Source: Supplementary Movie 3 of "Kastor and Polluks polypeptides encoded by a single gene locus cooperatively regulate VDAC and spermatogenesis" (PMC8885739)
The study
The authors screen testis-specific RNAs annotated as noncoding for hidden coding sequences. They follow two predicted small polypeptides from one mouse locus (Gm9999), Kastor and Polluks, and use CRISPR-Cas9 knockout mice to test what they do in sperm formation and male fertility. Mice lacking the mitochondrial channel protein VDAC3 are studied alongside.

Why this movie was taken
It is one of five matching movies (wild type, Kastor knockout, Polluks knockout, double knockout, VDAC3 knockout). This one shows mature spermatozoa from the cauda epididymis of Polluks knockout mice. Single greyscale panel, bright cells on a dark background; no fluorescent marker is described. Filmed on an upright Olympus BX-53 microscope with a high-speed camera at 200 frames per second. Playback speed and scale are not given, and no clock or scale bar is visible in the frames seen. The authors measured the bending angle of the midpiece, the part of the sperm tail that carries the mitochondria.

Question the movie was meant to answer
How do spermatozoa lacking Polluks move, and how does the midpiece behave during movement, compared with wild type?

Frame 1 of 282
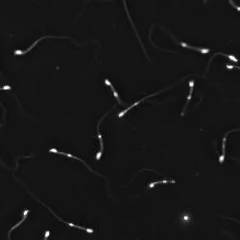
These are mature mouse sperm, each with a DNA-packed head that carries the acrosome, a midpiece, and a long, thin principal piece. In normal sperm, mitochondria wrap tightly around the midpiece axoneme and outer dense fibres. Dynein motors slide the axoneme's microtubules to make travelling bends, fuelled by ATP from glycolysis along the principal piece and respiration in the midpiece. The midpiece must therefore bend, yet keep its sheath intact. VDAC3 is a channel of the mitochondrial outer membrane, and its loss is known to impair mouse sperm motility. The movie asks whether removing Polluks alters swimming or midpiece flexing.

The Polluks-deficient cells have built the basic sperm plan: compact, strongly scattering heads lead into a visible midpiece and a fainter flagellum. Many carry a bright bead a few head lengths behind the head, probably a retained cytoplasmic droplet near the midpiece end, though a local sheath defect or fold could look similar. Midpieces range from nearly straight to gently curved, while several principal pieces curve widely and one loops back. Such shapes fit beating, but a single frame cannot distinguish active waves from fixed bends, or show a difference from wild type.

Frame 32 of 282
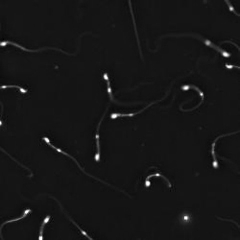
Dynein-driven bending is clearly working in these Polluks-deficient sperm, so most of the curves in the first frame were active, not fixed. The cell at upper left swims forward as alternating bends pass along its flagellum, and others cross the field's edges, so several cells make real headway. Not all do: a head at the right edge stays put, and a straight tail at the top only tilts without bending.

The midpiece bends too. The upper-right cell swings its head one way, folds sharply toward the other side, then straightens while advancing, showing a midpiece that can flex reversibly. The cell right of centre instead curls from nearly straight into a smooth hook and holds it over the second half of the interval. This could be a prolonged one-sided bend, or partly the cell rolling so that an existing curve comes into view. A second cell below hooks more gradually; its thin distal tail doubles back past the bead and shortens in view, so part of it probably leaves the focal plane.

The bright bead stays on the tail within these smooth arcs rather than acting as a hinge, favouring a droplet over a fold.

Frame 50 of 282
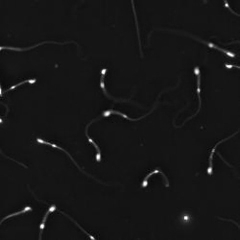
Polluks-deficient midpieces can release a deep bend and pass it along the tail. The sperm hooked right of centre swings its head away and straightens its midpiece in the first third of the interval, while its remaining curve moves more slowly out into the principal piece. The earlier hook was therefore a prolonged but reversible bend, probably released as dynein activity switched to the opposing side of the axoneme. Rolling may add to the change in shape, but the shifting curve fits a travelling wave.

The upper-right cell repeats its fold and recovery, and two central cells curve nearly straight midpieces into arcs. Several others advance, so motor activity and thrust persist.

The lower hooked sperm is the exception. It barely progresses and stays bent, and its curve now centres on the bead. That qualifies my earlier claim that beads never act as hinges: here the midpiece end may be weak, perhaps because of a retained droplet. One such cell cannot be attributed to Polluks loss.

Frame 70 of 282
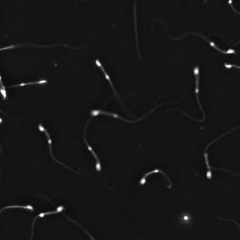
Polluks-deficient sperm are alternating between opposing bends, so dynein activity can still switch sides of the axoneme. The cell left of the central pair shows this best: its tail straightens early, then a reverse bend forms just behind the bead and moves into the principal piece while the midpiece curves the other way. The lower cell of the central pair straightens its midpiece, bends it again and releases it while swimming forward. These cycles show repeated midpiece flexing.

Thrust varies. The upper-central cell straightens and advances, but the previously hooked cell at right sends bends along its principal piece almost in place, perhaps because its head is tethered.

At lower left, a sperm swings a nearly straight midpiece widely and turns sharply at the bead, a second cell concentrating its bend there. The midpiece end may be locally compliant, although a normal bend passing the junction could look similar. The persistently hooked sperm still barely moves.

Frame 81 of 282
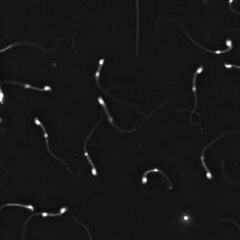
Polluks-deficient sperm are carrying bends from the midpiece into the principal piece. The lower-left cell shows this best: its sharp turn leaves the bead and opens into a smoother curve farther along the tail, while its straight midpiece arcs. This weakens my earlier suggestion of a compliant junction in that cell; a travelling bend explains the turn better.

The upper-central cell develops a new curve around the bead that spreads into the principal piece as its head swings. The upper-right midpiece forms a tight bend close behind the head, so flexing reaches the anterior midpiece too. The upper cell of the central pair, in contrast, swings a nearly straight midpiece while bending mostly beyond the bead.

The nearly stationary cell at right carries its deep principal-piece bend across the tail's axis until it appears looped, probably because bending or rolling leaves the image plane. The persistent hook tightens only slightly behind the head, suggesting limited residual flexibility or motor activity.

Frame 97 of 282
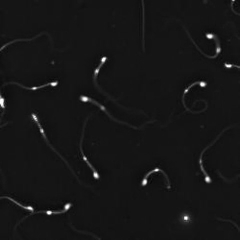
Polluks-deficient sperm appear to roll about their long axis as they swim. The upper-left cell flattens its curve until head and tail form a straight line with a narrow, edge-on head, then reappears broad-headed and bent the opposite way. The cell below also narrows its head and straightens while advancing. The beat plane has probably turned toward the viewer, so some reversals I attributed to dynein switching, including the one I described in this lower cell, may partly be rolling. In normal mouse sperm, rolling accompanies progressive swimming.

Other midpieces clearly flex. The upper-right cell spreads its tight anterior bend through the midpiece and past the bead, swinging its head back over the tail. The nearly stationary cell at right curls its straight midpiece in the same sense as its tail, producing a spiral, perhaps as one set of dyneins dominates.

The persistent hook opens only slightly behind the head, retaining its bend at the bead.

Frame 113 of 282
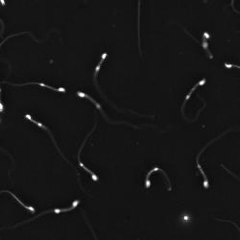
Polluks-deficient sperm are coupling probable rolling with repeated midpiece bending. The upper-left cell swings its head down, passes through a straight, narrower-headed view, curves the opposite way and then tips down again while advancing. This second edge-on view fits rolling, although mouse sperm can also attempt a roll with a beat and fall back (PMC4354980). The upper-right cell's tight arc collapses into a short, partly blurred line, probably as its bent plane turns toward the viewer.

The nearly stationary cell at right straightens its midpiece as its tail spiral opens into a loose loop, so that spiral was reversible. The lower-left midpiece also straightens and rebends as the cell moves forward.

In the lower-central and lower-right cells, and in the formerly edge-on cell at left, bends deepen at or just beyond the bead while the midpiece is nearly straight, fitting waves entering the principal piece.

The persistent hook only tightens slightly. Its visible tail ends soon after the bead, but a longer thin tail was seen doubling back at the start, so the rest is probably out of the focal plane rather than missing.

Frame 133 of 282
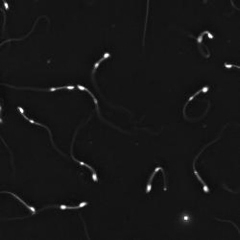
Polluks-deficient sperm are bending their midpieces in one sense while the principal piece bends in the other, the S-shape expected when alternating waves run down the axoneme. In the lower-central cell, the sharp bend at the bead moves into the principal piece as the midpiece arches the opposite way, so that bend was travelling. The left-hand cell's midpiece curls steadily, but its principal piece bends, straightens and bends again, suggesting a faster distal beat on a slower midpiece change.

The upper-right cell reopens from its collapsed view into a tight midpiece arc with a looped tail, supporting my reading of a bent plane turned edge-on. The upper-left cell advances with another narrow-headed phase. The nearly stationary cell at right smooths its tail into a round loop, perhaps from one-sided dynein activity.

The persistent hook straightens its midpiece, concentrating the bend at or just beyond the bead: that midpiece is not rigid, though the hook never releases.

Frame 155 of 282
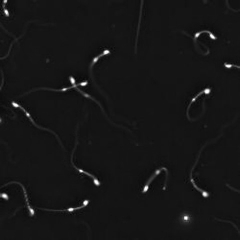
Polluks-deficient sperm keep rolling and beating at close quarters. Two central cells swim head-on, their heads overlap briefly, then slide past and cross without sticking, so both retain thrust and probably lie at slightly different depths. The left-hand cell passes through a straight, narrow-headed phase early on, then ends with its midpiece curved the opposite way. That sequence fits a half roll, although active bend reversal could contribute.

Midpiece flexing is clearer in the upper-right cell, which opens its tight arc into a shallower one and then begins to curl again. The lower-right cell also bends a nearly straight midpiece, while the cell at right stays looped and nearly in place. A beadless sperm at lower left makes no headway either: its body swings steeper around an almost fixed head, so the head is probably tethered.

The persistent hook's midpiece is now almost straight, and its sharpest curve has moved beyond the bead into the proximal principal piece. This argues against my earlier idea of a weak hinge at the bead. The short visible part of its tail barely changes, with the rest probably still out of the focal plane.

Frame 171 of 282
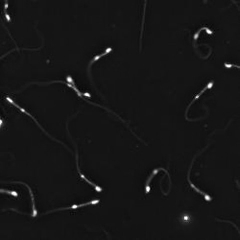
Polluks-deficient sperm are cycling their midpieces between bent and straight. The lower-central cell arches its midpiece further, then straightens it and opens the curve beyond the bead while advancing. The lower-left cell with a bead also straightens late as its head turns narrow, fitting active unbending combined with rolling. The left-hand cell reverses its principal-piece curves more than once, so its distal beat continues through its own edge-on phase.

The persistent hook now reveals a longer principal piece looping beyond its former visible end. The thin tail seen at the start has returned to view, which confirms that it had only left the focal plane. Its midpiece bends again as the loop appears, so it is neither rigid nor fully locked, though the cell still makes no headway.

The central pair overlap again: one cell's midpiece swings alongside the other's, and both advance little. Contact or hydrodynamic drag may be holding them back. The upper-right midpiece opens, then curls tightly again, another reversible flex.

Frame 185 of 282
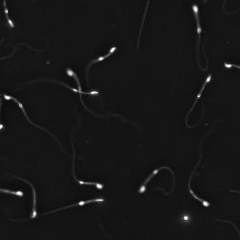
Polluks-deficient midpieces can straighten quickly as well as flex. The upper-right cell opens its tight curl slightly, then its head swings abruptly away late in the interval and the midpiece becomes almost straight, while the tail loop narrows into a hairpin. Bending or rolling out of the image plane could exaggerate that snap, but the reversible bending argues against a permanently curled sheath.

The left-hand cell does the opposite: its midpiece bends late as alternating curves appear along a previously almost straight principal piece, and its head broadens, consistent with active bending plus rolling. In the lower-central cell, the bend just beyond the bead deepens while the midpiece arches briefly, then straightens.

The central pair slides farther across, one cell advancing and the other curving its midpiece, so contact is not fixing them together, weakening my drag explanation. The persistent hook straightens its midpiece and widens its principal-piece loop, a partial release, though without clear headway.

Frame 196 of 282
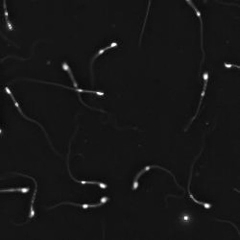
Polluks-deficient sperm can unfold a looped principal piece and turn it into travel. The upper-right cell opens its hairpin into a long, gently curved tail as its head leaves the field, and its midpiece takes on only a shallow bend.

The persistent hook also releases further: its midpiece curves again, its loop opens into a broad arc reaching well beyond the former turn, and its head shifts slightly forward. That corrects my earlier claim that this hook never releases, and argues against permanent locking, although its net progress remains small.

In the nearly stationary cell at right, the loop instead collapses into a line ending near its old turn while the head broadens, which fits rolling of a bent tail more than true straightening. The lower-left cell also broadens its head as its straight midpiece curves, while the left-hand cell straightens its midpiece and narrows its head, so active flexing and rolling remain coupled. The central pair straighten their midpieces and slide farther past each other, again without sticking.

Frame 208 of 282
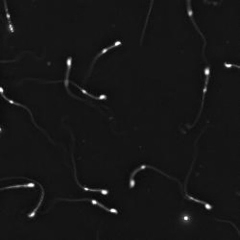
Polluks-deficient midpieces can reverse a bend within a fraction of this interval. The lower cell of the closely paired sperm at lower left swings its head across the tail axis: its curved midpiece flattens, angles the opposite way by mid-interval and then stays nearly straight as the cell advances. Opposing dyneins taking over would explain this, though its head also narrows, so rolling may contribute. Its neighbour keeps a straight midpiece and a bend at the bead while bends still change farther along its tail.

The lower-right cell straightens its midpiece as curvature concentrates just beyond the bead, fitting a wave entering the principal piece. The left-hand cell passes through another straight-tailed phase, then bends its midpiece and tail again as it leaves the field.

The persistent hook straightens its proximal principal piece but keeps its midpiece arched, so its release is mainly distal. In the nearly stationary cell at right, a small distal hook reappears, supporting rolling of a still-bent tail; its head creeps forward.

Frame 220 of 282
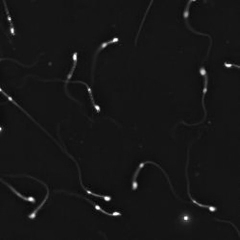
Polluks-deficient midpieces can reverse curvature within this interval. At the lower-left edge, a sperm starts with a straight midpiece, arches one way, swings its head through a steep straight pose and finishes curved the other way. This fits opposing dyneins taking turns, with some rolling possible. The lower cell of the central pair straightens its midpiece quickly while a reverse bend forms at and beyond the bead, then holds that pose.

The left-hand cell carries alternating tail waves until late, when midpiece and proximal tail become almost straight together, probably because the beat plane turns edge-on. The nearly stationary cell at right does the opposite: its line-like tail opens into an S as its head broadens, supporting rolling.

The persistent hook straightens its midpiece as curvature shifts into the principal piece, so its bend does travel, still with little headway. The upper-right cell's head swings back into view as its tail bends deeply, so my "travel" for it was partly head swing.

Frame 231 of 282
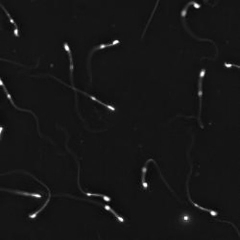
Polluks-deficient sperm are turning bend release into forward travel. In the central pair, the lower cell gives up the reverse bend at its bead, and head, midpiece and proximal tail swing into one straight line as it advances. The upper cell swings its midpiece across the tail axis while moving the other way, so the bodies separate and only their tails still cross. Late narrowing of the lower cell's head suggests that rolling adds to its straightening.

The closely paired cells below differ. One straightens its midpiece and advances, while the other reverses its midpiece's gentle curve but keeps its sharp bend at the bead and gains little ground, although waves still shape its distal tail.

The persistent hook straightens its midpiece further but tightens the proximal principal piece again, so its release was partial and its curvature may cycle slowly. The upper-right midpiece recurls deeply. In the nearly stationary cell at right, the S flattens toward a line as the head narrows, another probable roll.

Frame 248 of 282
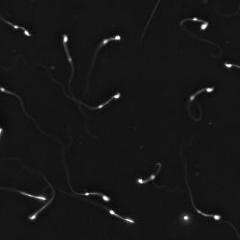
Polluks-deficient sperm are launching new bends at the midpiece end. In the lower cell of the central pair, the straight body breaks at the bead early, the head broadens and swings across the tail axis, and by the end the curve sits in the proximal principal piece with little forward gain. The upper cell straightens its curved midpiece while advancing, then late on a sharp alternating wave appears beyond its bead.

The persistent hook rolls: its bend collapses into a line, then reopens as a narrow loop curving the opposite way. A whole bent tail turning over explains this better than dynein switching, so the slow curvature cycling I proposed may partly have been rotation.

The nearly stationary cell at right likewise opens its line into a growing loop as its midpiece arcs, confirming that its tail stayed bent. The upper-right cell folds its head sharply at the anterior midpiece, while its principal piece bends beyond the bead.

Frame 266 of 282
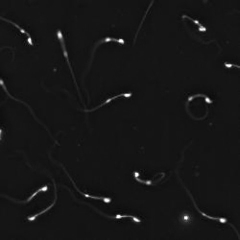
Polluks-deficient sperm are sending bends down the tail and turning them into forward movement. In the upper cell of the central pair, the wave launched beyond the bead travels distally and leaves midpiece and proximal tail in one straight line as the head advances. The lower cell gains more ground, its main bend slipping farther behind the bead while its straight midpiece takes on a gentle curve.

Other midpieces flex in both directions. At lower centre, one arched midpiece straightens late while its neighbour's straight one arches; the second head also broadens, so rolling may contribute. The upper-right cell unfolds its midpiece as its tail turn sharpens, probably partly another turn toward edge-on.

The nearly stationary cell at right widens its loop, then curls its midpiece abruptly in the same sense, nearly closing a ring. Rolling face-on could widen the loop, but the late head swing suggests active bending. The persistent hook likewise deepens its midpiece curve without headway.

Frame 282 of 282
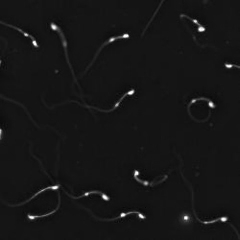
Polluks-deficient sperm are still starting new midpiece bends as the movie ends. The lower cell of the central pair swings its head to one side, then sharply back by mid-interval. A deep curve forms at and just beyond the bead and is held while smaller waves continue distally, probably as opposing dyneins take over, with little headway. The upper cell advances almost straight, then curves its midpiece late.

The upper-central cell instead straightens its midpiece and opens the curve behind its bead, leaving a nearly straight proximal tail. At lower centre, one straight midpiece arches as its head broadens, so rolling may again contribute; its neighbour advances while staying arched.

The near-ring at right and the persistent hook keep their midpieces strongly curved, with little progress, and the beadless lower-left sperm curls further around an almost fixed head. Overall, loss of Polluks abolishes neither beating nor reversible midpiece flexing in these cells. Its midpieces do bend less than those in the matched wild-type movie (median about 34° against 60°, over both whole recordings), though one movie each cannot show why.

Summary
A sperm swims when dyneins bend its axoneme through the midpiece, which carries the mitochondrial sheath, and into the principal piece. Most of these Polluks-deficient sperm beat throughout. Every fifth frame is a repeat; if each recorded frame was kept, the movie lasts about 1.1 s. By frame 32 several were advancing and midpieces were flexing. Through frame 81, bends passed from midpiece to principal piece. From frame 97, narrowing and broadening heads suggested rolling, so some apparent bend reversals are ambiguous. Two central cells crossed near frame 155 and had separated by frame 231 without sticking; each covered about five to six midpiece lengths in the movie.

Three beating cells made little headway. The persistent hook's midpiece alternately straightened and curved, and its principal piece, visible at the start and out of the focal plane later, uncoiled by frame 220. The cell at right repeatedly looped its tail and ended as a near-ring. A beadless lower-left cell pivoted around an almost fixed head. A head at the right edge never moved, and a straight tail at the top only tilted.

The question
Sperm lacking Polluks are motile, many progressive, and their midpieces are not uniformly rigid. The upper-right midpiece is nearly straight at frame 1, sharply bent behind the head at frame 81 and arched at frame 171. A lower-left cell reverses its midpiece curvature leading up to frame 220.

They nevertheless bend less than in the matched wild-type movie. Midpiece bend, measured from head to bead, has a median of about 34° here against 60° in wild type, and exceeds 90° in 6% against 29% of measurements. The swing within a tracked cell is about 99° against 172°. The Kastor-knockout movie lies near wild type in swing (174°), while double-knockout (47°) and VDAC3-knockout (37°, four tracks) midpieces swing least. So Polluks loss looks like a partial loss of midpiece bending. One movie per genotype, flattened to two dimensions and mixed with rolling, cannot prove this, or separate a stiffer midpiece from a weaker beat.

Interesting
1. Many sperm carry a bright bead behind the midpiece, but so do sperm in the wild-type movie, so Polluks loss need not explain it. Retained cytoplasmic droplets are common on mouse cauda sperm (PMC3796460). The upper-central cell's bead stays unusually close to its head, about 14 pixels against 19 in most others. A short midpiece, incomplete droplet migration or steady tilt could explain that. Confidence is high for the variation, low for its cause. Membrane and mitochondrial dyes with electron microscopy would test it.

2. Three cells beat almost in place, one clearly around its head. Tethering is likely, and loosely attached sperm also occur in ordinary mouse samples (PMC4354980), though unbalanced dynein switching could sustain the large curves. Confidence is moderate. Counting such cells across genotypes on non-adhesive surfaces would help.

3. Bends often concentrate at or just beyond the bead (frames 171 and 220) while the midpiece stays nearly straight. With the smaller midpiece swing, this fits a stiffer midpiece, though a passing wave looks similar. Losing SPATA33, which binds calcineurin and the mitochondrial protein VDAC2, makes the mouse midpiece inflexible (PMC8536318), so a sheath-linked signal is a possible route. Confidence is low to moderate. Three-dimensional tracking and micropipette bending of immobilised tails could test it.

